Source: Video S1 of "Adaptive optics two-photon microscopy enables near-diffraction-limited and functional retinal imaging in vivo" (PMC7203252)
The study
The authors build a two-photon fluorescence microscope with adaptive optics, which measures and corrects the optical aberrations of the eye, and use it to image the retina of living, anaesthetised mice through the pupil.

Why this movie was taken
It belongs to the functional imaging of retinal ganglion cells (RGCs). Wild-type ICR mice received an intravitreal injection of AAV9-hsyn-GCaMP6s and were imaged about three weeks later. GCaMP6s is a calcium sensor (brighter when calcium rises), shown here in greyscale in a single panel. The text cites this movie for RGC somas (cell bodies) and dendrites. Excitation was at 920 nm, at 3.8 frames per second; the printed clock runs from 0.00 to 57.46 s. According to the methods, a blue LED flash of about 10 ms was given to the eye every 10 s; the first and last frames show no flash marker. The movie was probably taken with full aberration correction, but its caption does not say so. No scale bar is visible.

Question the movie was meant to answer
Does the calcium signal of the labelled cell change during repeated light stimulation, and if so where in the cell and with what time course?

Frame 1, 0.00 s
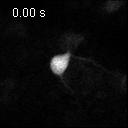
A neuron in the inner retina of a living mouse, which the authors identify as a retinal ganglion cell, fills with GCaMP6s and sits at the output end of the visual circuit. Photoreceptors sense light and drive bipolar cells, which release glutamate onto ganglion-cell dendrites while amacrine cells supply inhibition. Depolarisation triggers spikes that leave along the axon to the brain and opens voltage-gated calcium channels, so the sensor reports activity, smoothed by its slow kinetics to the scale of a second or so. Blue flashes about every 10 s will test whether this cell responds to light onset or offset, and whether its soma and processes respond together.

The cell is in its starting state, with no flash marked. Its soma tapers into a stout stump, near which a thin process begins and runs far across the field; a second fine process leaves the opposite side. Either could be a dendrite or the axon. The soma far outshines them, mostly because it holds more sensor in the focal volume, so this brightness alone does not reveal high calcium. The sensor signal shows no dark nucleus, perhaps because GCaMP has entered it or because of axial blur. The dim patches nearby are probably out-of-focus cells or neurites.

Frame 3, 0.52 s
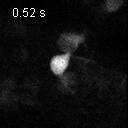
The neighbouring cells, rather than the labelled ganglion cell, respond first: calcium rises in several of them within half a second. The patch beyond the soma's stump nearly triples in signal by 0.52 s and takes on a soma-sized outline, a second cell at the field's edge almost doubles, and faint bodies appear around the lower process and farther off. This supports the earlier guess that the patches are other labelled neurons.

Each neighbour brightens in place, within a fixed outline and at its own rate, which fits GCaMP6s loading with calcium better than a change of focus: the labelled soma keeps its size and the far part of the long process shows no consistent loss. A flash just before the first frame would explain a shared start, although none is marked. The start of scanning is an alternative, since other two-photon retinal studies wait at least 10 s for laser-induced activity to subside (PMC13462126).

The labelled soma rises only about 5%, which could be a weak early response or light from the neighbours that overlap it.

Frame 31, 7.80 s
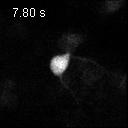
The labelled ganglion cell goes through its first calcium transient, clearly later than its neighbours. They peak by about 1 s, whereas its soma stays near its starting level until about 1.8 s, reaches half its rise near 2.3 s and is clipped by the display from about 2.6 s. Both processes brighten in the same few frames, the lower one showing a distal fork, and a third fine process appears faintly on another side of the soma. All then dim, and by 7.80 s the soma is close to its starting level and the processes are faint. A fast rise and slow fall fit a burst of spikes opening calcium channels, followed by calcium clearance and slow GCaMP6s unbinding. Spikes probably carried depolarisation into the processes, but the frame rate cannot show where calcium rose first.

The fork suggests that the lower process is a dendrite, since ganglion-cell axons rarely branch within the retina.

The neighbours fade smoothly in fixed outlines over the same seconds, as a decaying early response would. Brief tissue shifts at 2.08 and 5.72 s sharpen the processes for about one frame each, too briefly to produce the seconds-long response.

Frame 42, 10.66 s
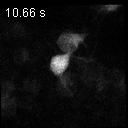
The labelled ganglion cell finishes its slow calcium decline, then its neighbours respond a second time. Until 10.14 s its soma and processes keep dimming, as calcium clearance and slow sensor unbinding would predict, so recovery was not complete at 7.80 s. The 10.14 s frame exactly repeats the one before it, probably because it replaces a frame flooded by the blue flash. At 10.40 s, with the tissue still steady, the adjacent soma has nearly doubled in signal, the edge cell is brighter and bodies emerge beside the lower process and farther away. By 10.66 s the adjacent soma stands out clearly, with a brighter wedge that is probably cytoplasm beside a sensor-poor nucleus.

This repeats the 0.26-0.52 s pattern 10.14 s later, close to the flash interval, so shared light-driven input is now the better explanation and laser onset a weaker one.

A brief tissue shift at 10.66 s adds to the neighbours' brightness, but their rise had already begun. The labelled soma rises only about 5-8%, and the distal long process, already faint, does not change. A larger delayed rise, as before, would favour a light response.

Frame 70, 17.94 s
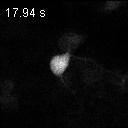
The labelled ganglion cell goes through a second calcium transient, the delayed rise that the last note said would favour a light response. Its soma starts to brighten at about 11.96 s, reaches half its rise at 12.48 s, is partly clipped by the display at 13.00-14.82 s, then declines to near its pre-response level by 17.94 s. Both processes rise in the same few frames and the lower fork reappears. The fork fades gradually after about 14.6 s, and the processes generally lose half their gain up to a second before the soma, perhaps because thin branches, with more membrane per volume, clear calcium faster.

The half-rise falls 10.14 s after the first, and 2.3 s after the probable flash, the same delay as before if the first flash came at the start. The neighbours fade smoothly throughout, so the rise is not field-wide. A lag of about two seconds behind them is too long for sensor kinetics alone, and most mouse ganglion-cell spike responses peak 40-240 ms after a light step (PMC6806000). This cell probably fires late, perhaps on release from amacrine inhibition or as photoreceptors recover from a bright flash.

A one-frame tissue shift at 13.78 s brightens several structures, but the response began well before it.

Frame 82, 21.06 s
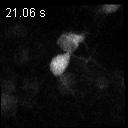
The labelled ganglion cell keeps recovering, then its neighbours respond for a third time, 10.14 s after the last. Until 20.28 s its soma goes on dimming and falls below the level it had before the second transient, so calcium was still clearing at 17.94 s, though loss of active sensor or slow focus drift could add to the decline. A one-frame tissue shift at 18.72 s does not interrupt it.

The 20.28 s frame again repeats its predecessor exactly, probably hiding a flash. The adjacent soma then brightens in steady tissue at 20.54 and 20.80 s, before a second brief shift at 21.06 s, where its wedge of probable cytoplasm gives off a fine process. The edge cell and the bodies beside the lower process brighten too. Their order and fixed outlines fit calcium rising in several cells that share light-driven input, while the shift sharpens the adjacent soma and its fine process and narrows the labelled soma.

The neighbours' timing therefore supports a real lag in the labelled cell, which shows no clear new rise yet. The far part of its long process remains as faint as before.

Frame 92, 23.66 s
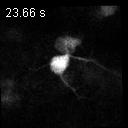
The labelled ganglion cell fires its third calcium transient, with a half-rise at 22.62 s, 10.14 s after the second and again about 2.3 s after the probable flash. Its soma starts to brighten at 22.10 s, gains most of its response by 22.88 s, stays bright and is at its highest at 23.66 s. The long process, the lower process and the lower fork brighten over the same frames, so focus does not recover ahead of the soma; calcium probably rises through soma and neurites together, too quickly to tell which part leads. In other mouse ganglion cells, spikes back-propagate into dendrites to a degree that depends on cell type (PMC7193577), so back-propagation or shared synaptic input could link the parts.

The third fine process returns faintly from about 22.62 s and is clearest at 23.66 s. Several processes around one soma suit a ganglion cell's dendritic arbor, although one could be the axon.

A one-frame tissue shift at 23.66 s sharpens the processes and adjacent soma and adds to that last step, but the response came first. The neighbours otherwise fade smoothly, as their earlier response decays.

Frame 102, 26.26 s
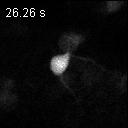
The labelled ganglion cell enters the recovery phase of its third transient, with calcium clearance and slow GCaMP6s unbinding probably outpacing any remaining influx. From 23.92 s its soma dims steadily, passing half its gain near 25.7 s, but stays well lit at 26.26 s. Both main processes fade to faint traces and the lower fork is nearly lost; most parts of the neurites lose half their gain a few tenths of a second to almost a second before the soma. Faster clearance in thin neurites, with more membrane per volume, could explain this because the soma's outline holds steady, although clipping may hide the soma's earliest decline.

The adjacent soma and the edge cell fade over the same period in fixed outlines, continuing the decay of their earlier response. The cells fall at different rates, which fits calcium decline in each better than a loss of light across the field.

The third process weakens with the others and sinks into the noise over about a second. Its brief clarity at 23.66 s owed something to the tissue shift, but some signal persists through 24.70 s.

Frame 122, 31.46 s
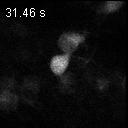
The labelled ganglion cell completes most of its slow calcium recovery, then its neighbours respond for a fourth time, again 10.14 s after the last. Until 30.42 s its soma dims with a mostly steady outline while its processes fade and the adjacent soma nearly disappears, as expected if calcium clearance and sensor unbinding continue in both cells. A brief tissue shift at 27.30-27.56 s interrupts this without changing its course.

The 30.42 s frame repeats its predecessor exactly, probably hiding a flash. By 30.68 s the adjacent soma has nearly doubled in signal, and by 31.46 s it shows its wedge of probable cytoplasm and a fine neurite crossing near the labelled cell's long process. The edge cell, a diffuse body beside the lower process and a small body farther away brighten too. No tissue shift accompanies this rise, which makes a shared calcium response the best explanation and refocusing a poor one. The fixed interval, equal to within one frame, also fits the flash better than breathing.

The labelled soma rises only about 10% and then levels off, as at this stage of earlier cycles.

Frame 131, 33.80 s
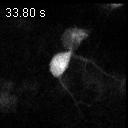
The labelled ganglion cell enters its fourth calcium transient, with a half-rise at 32.76 s, 10.14 s after the third, as a new delayed burst of spikes would produce. Its soma starts to brighten at 32.24 s, is well above its pre-response level by 33.28 s and is brighter still at 33.80 s. Most of this rise happens in steady tissue, so it does not depend on movement.

The long process, the lower process and its fork brighten in the same frames as the soma. The parts near the soma become visible first because they start brighter, not because calcium is seen to spread outward. Meanwhile the adjacent soma, the small body and the diffuse body fade, as expected from the decay of their earlier response.

At 33.80 s the labelled soma elongates, the adjacent soma brightens and the edge cell moves largely out of view within one frame. The tissue was probably moving during the scan, so shape and brightness in this single frame are unreliable, but the transient was already well advanced.

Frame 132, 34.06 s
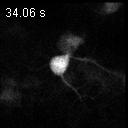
The labelled ganglion cell stays strongly active as the brief tissue movement subsides, so its fourth calcium transient is well established. Its soma returns from the stretched shape to a rounder outline within one frame, yet remains about as bright as before. A neuron would not change shape and recover this fast; the stretch was probably tissue moving during the scan. Because the brightness outlasts the distortion, calcium is probably high through sustained or recent spiking.

The near part of the long process and the lower process are sharp and bright along with the soma, as expected if spikes depolarise the neurites too, although the tissue is still settling and slight refocusing could add to this.

The adjacent soma drops back towards its slow decay while the edge cell comes back into view. These opposite one-frame changes fit tissue settling, so they say nothing about a new response in either neighbour.

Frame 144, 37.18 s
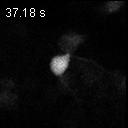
The labelled ganglion cell enters the slow recovery of its fourth calcium transient, as extrusion, uptake into stores and gradual GCaMP6s unbinding probably outpace any remaining influx. Its soma is brightest at about 34.6 s, then dims steadily, passing half its gain near 36.4 s, but is still well lit at 37.18 s. With no abrupt movement here, this smooth decline supports a real transient whose fall is slower than its rise.

The processes fade sooner, losing half their gain about half a second to more than a second before the soma. The lower fork is barely visible by 35.62-36.14 s and the outer part of the long process is nearly gone by 36.14 s, while the parts nearer the soma last longer. Thin branches may clear calcium faster, but the outer parts also start close to the detection limit, and by 37.18 s the lower process looks blurred, so slight defocus could contribute.

The adjacent soma and edge cell dim too. The adjacent soma loses over 40% of its signal while the labelled soma loses about 20%, which fits calcium falling separately in each cell better than a uniform loss of light.

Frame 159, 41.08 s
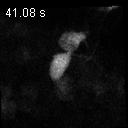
The labelled ganglion cell completes most of its fourth recovery, then its neighbours respond for a fifth time, 10.14 s after the fourth. Until 40.56 s its soma dims steadily with a stable outline, as expected while calcium clearance and GCaMP6s unbinding continue. A one-frame tissue shift at 37.96 s sharpens both processes and the adjacent soma, so the processes looked faint partly because they lay slightly out of focus.

The neighbours begin to rise at 40.82 s, in a frame without distortion: the adjacent soma doubles, and the body beside the lower process and the edge cell brighten. Their calcium response therefore starts before the movement.

At 41.08 s the tissue moves during the scan. The labelled soma is stretched, the edge cell is reduced to a streak and the adjacent soma becomes very bright, with fine neurites beside it. Much of the adjacent soma's brightness fits its continuing calcium rise; the movement adds the rest and helps reveal the neurites. The labelled soma brightens a little, as at this stage of earlier cycles, and no fifth transient is established in it yet.

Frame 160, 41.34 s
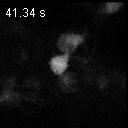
The labelled ganglion cell stays at about the same calcium level while the tissue movement subsides, and its neighbours continue their fifth response. Its soma goes from stretched to compact and tapered within one frame, which living cytoplasm could hardly do, and the edge cell regains a body from a streak. Both changes fit tissue that was moving during the scan. The soma's brightness is essentially unchanged, so a fifth transient is not yet established in this cell.

The adjacent soma dims by about a sixth in the same 0.26 s, and most of the fine neurites beside it disappear. GCaMP6s in other neurons usually takes longer to lose that much signal, so this drop is mostly the movement ending. What remains is still more than three times the level before the rise and close to its usual level at this stage, so most of the preceding increase was a real calcium response.

Other early responders, including the diffuse body beside the lower process and a group farther from the cell, are still brightening. Earlier somatic transients followed about two seconds after the neighbours' first rise, so a rise soon would extend the rhythm.

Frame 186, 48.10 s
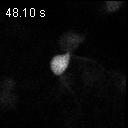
The labelled ganglion cell goes through its fifth calcium transient, with a half-rise at 42.90 s, 10.14 s after the fourth, extending the rhythm expected if each flash evokes spikes. Its soma starts to brighten at 42.38 s, is clearly raised by 43.16 s, is brightest around 43.7-43.9 s, then declines slowly and is still brighter at 48.10 s than at 41.34 s. Its peak is lower than in the earlier transients, but so is the level it starts from. Both processes rise in the same frames, the lower fork reappears, and the third process returns faintly.

One-frame tissue shifts at 43.68 and 46.02 s briefly sharpen the processes and exaggerate the somatic peak, but the rise began before the first and the soma stays bright with a steady outline after it. The adjacent soma fades over the same seconds, which rules out a field-wide gain in signal.

The processes lose half their gain about half a second to a second before the soma. Quicker clearance in thin neurites could contribute, although they lie near the edge of focus and start from a weak signal, and by 48.10 s the lower one is only a blur.

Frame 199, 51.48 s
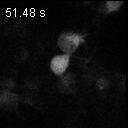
The labelled ganglion cell completes more of its fifth recovery, then its neighbours respond for a sixth time, 10.14 s after the fifth. Its soma dims slowly through 50.70 s with a steady outline, as expected if calcium clearance and GCaMP6s unbinding continue. A brief tissue shift at 48.36 s sharpens the processes without a lasting somatic rise, so their faintness at 48.10 s was at least partly defocus.

The adjacent soma fades until 50.70 s, is bright again by 50.96 s, when a blank margin marks another brief shift, and brightens further at 51.22 and 51.48 s after the tissue has settled, its wedge and fine process again distinct. The edge cell and the bodies beside the lower process and farther away keep rising too. A gain that builds over half a second in steady tissue fits calcium better than movement.

A small ring-like body, probably cytoplasm around a sensor-poor nucleus, stands out more sharply than before at the site of an earlier faint responder, so focus may have changed slightly. The labelled cell's long process is faint throughout and does not fade further. Its soma shows no sixth transient yet.

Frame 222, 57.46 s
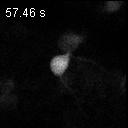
The labelled ganglion cell goes through its sixth calcium transient, with a half-rise at 53.04 s, 10.14 s after the fifth, and the movie ends early in its recovery. Its soma has risen only slightly by 52.52 s, peaks near 54.1-54.3 s, declines slowly through 56.42 s and is dimmer at 57.46 s. This peak is the lowest of the six, and nothing in the soma is clipped by the display. Both processes and the lower fork brighten in the same frames, are clearest near 53.6-54.1 s, then fade ahead of the soma.

The adjacent soma, the ring-like body and the diffuse one beside the lower process fade throughout, as their own earlier response decays. A one-frame tissue shift at 55.90 s comes too late to explain the rise, and the soma keeps a nearly steady outline otherwise.

Six half-rises spaced by 10.14 s, each about two seconds after the neighbours' first rise, make delayed light-evoked spiking the best explanation. Soma and neurites rise together within about a second and somatic calcium falls over several. Without flash markers the true latency rests on inference, and the processes' size of response is uncertain because they lie near the edge of focus.

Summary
In the retina, photoreceptors drive bipolar cells, which excite ganglion cells while amacrine cells inhibit them. Spiking opens voltage-gated calcium channels, so GCaMP6s reports recent activity. The labelled neuron, which the authors identify as a ganglion cell, starts with a bright soma and faint processes (0.00 s). Two groups of cells respond in turn. Several neighbours rise within 0.3-0.5 s, starting at 0.26, 10.40, 20.54, 30.68, 40.82 and 50.96 s, and fade over several seconds in fixed outlines. The labelled cell follows with six calcium transients, at half-rise by 2.34, 12.48, 22.62, 32.76, 42.90 and 53.04 s. Its soma and processes brighten together within about a second, then fade as calcium is cleared and the sensor unbinds (17.94 s is late in one recovery). Its soma's trough level falls by about a quarter between the second and sixth responses, while the neighbours' peaks hold. Brief tissue shifts, such as the stretch at 41.08 s, distort single frames. The movie ends during the sixth recovery (57.46 s).

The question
Yes, in soma and processes, with a delay. The six somatic half-rises are 10.14 s apart to within one frame, close to the reported flash interval. No flash is marked, but the frames at 10.14, 20.28 and 30.42 s exactly repeat their predecessors, probably replacing flash-flooded frames. On that reading the neighbours respond within about 0.3 s, and the labelled soma starts to rise about 1.8-2.1 s after each flash, reaches half at 2.3 s and is highest roughly 3-4 s after it. The soma gains about 25-55% over its level just before each flash, a minimum for the earliest, clipped responses. The processes brighten in the same frames, by a larger fraction, and lose half their gain roughly half a second to a second before the soma. Which part leads cannot be resolved at this frame rate, and focus makes process amplitudes uncertain.

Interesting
1. The labelled cell lags its neighbours by about two seconds in every cycle. Most mouse ganglion-cell spike responses peak 40-240 ms after a light step (PMC6806000), so sensor kinetics and ordinary latency do not explain this. Release from amacrine inhibition, or an OFF-type discharge as photoreceptors recover from a bright flash, are guesses. Another recording from this study (Video S2) also has early and later cells on the same rhythm. I am confident of the lag, not its cause. Varying flash strength and blocking inhibition would test it. The neighbours may include displaced amacrine cells, since the synapsin promoter is not subtype-specific (PMC5875792).

2. Tissue shifts last about one frame and recur every 2-6 s, sometimes near the neighbours' rise. That rise starts before the shift at 10.66, 21.06 and 41.08 s and occurs without one at 30.68 s, so refocusing does not produce it. Breaths may cause the shifts; recording respiration would tell.

3. The labelled soma's trough falls while the neighbours' peaks stay level, which argues against uniform bleaching. Slow focus drift, or calcium still settling after earlier activity, could explain it. The missing dark nucleus raises another possibility: in cultured cortical neurons, virally expressed GCaMP6f filled the nucleus by three weeks, and such accumulation goes with disturbed calcium handling (PMC5904127). Confidence is low. A calcium-insensitive fluorophore and a nuclear label would help.

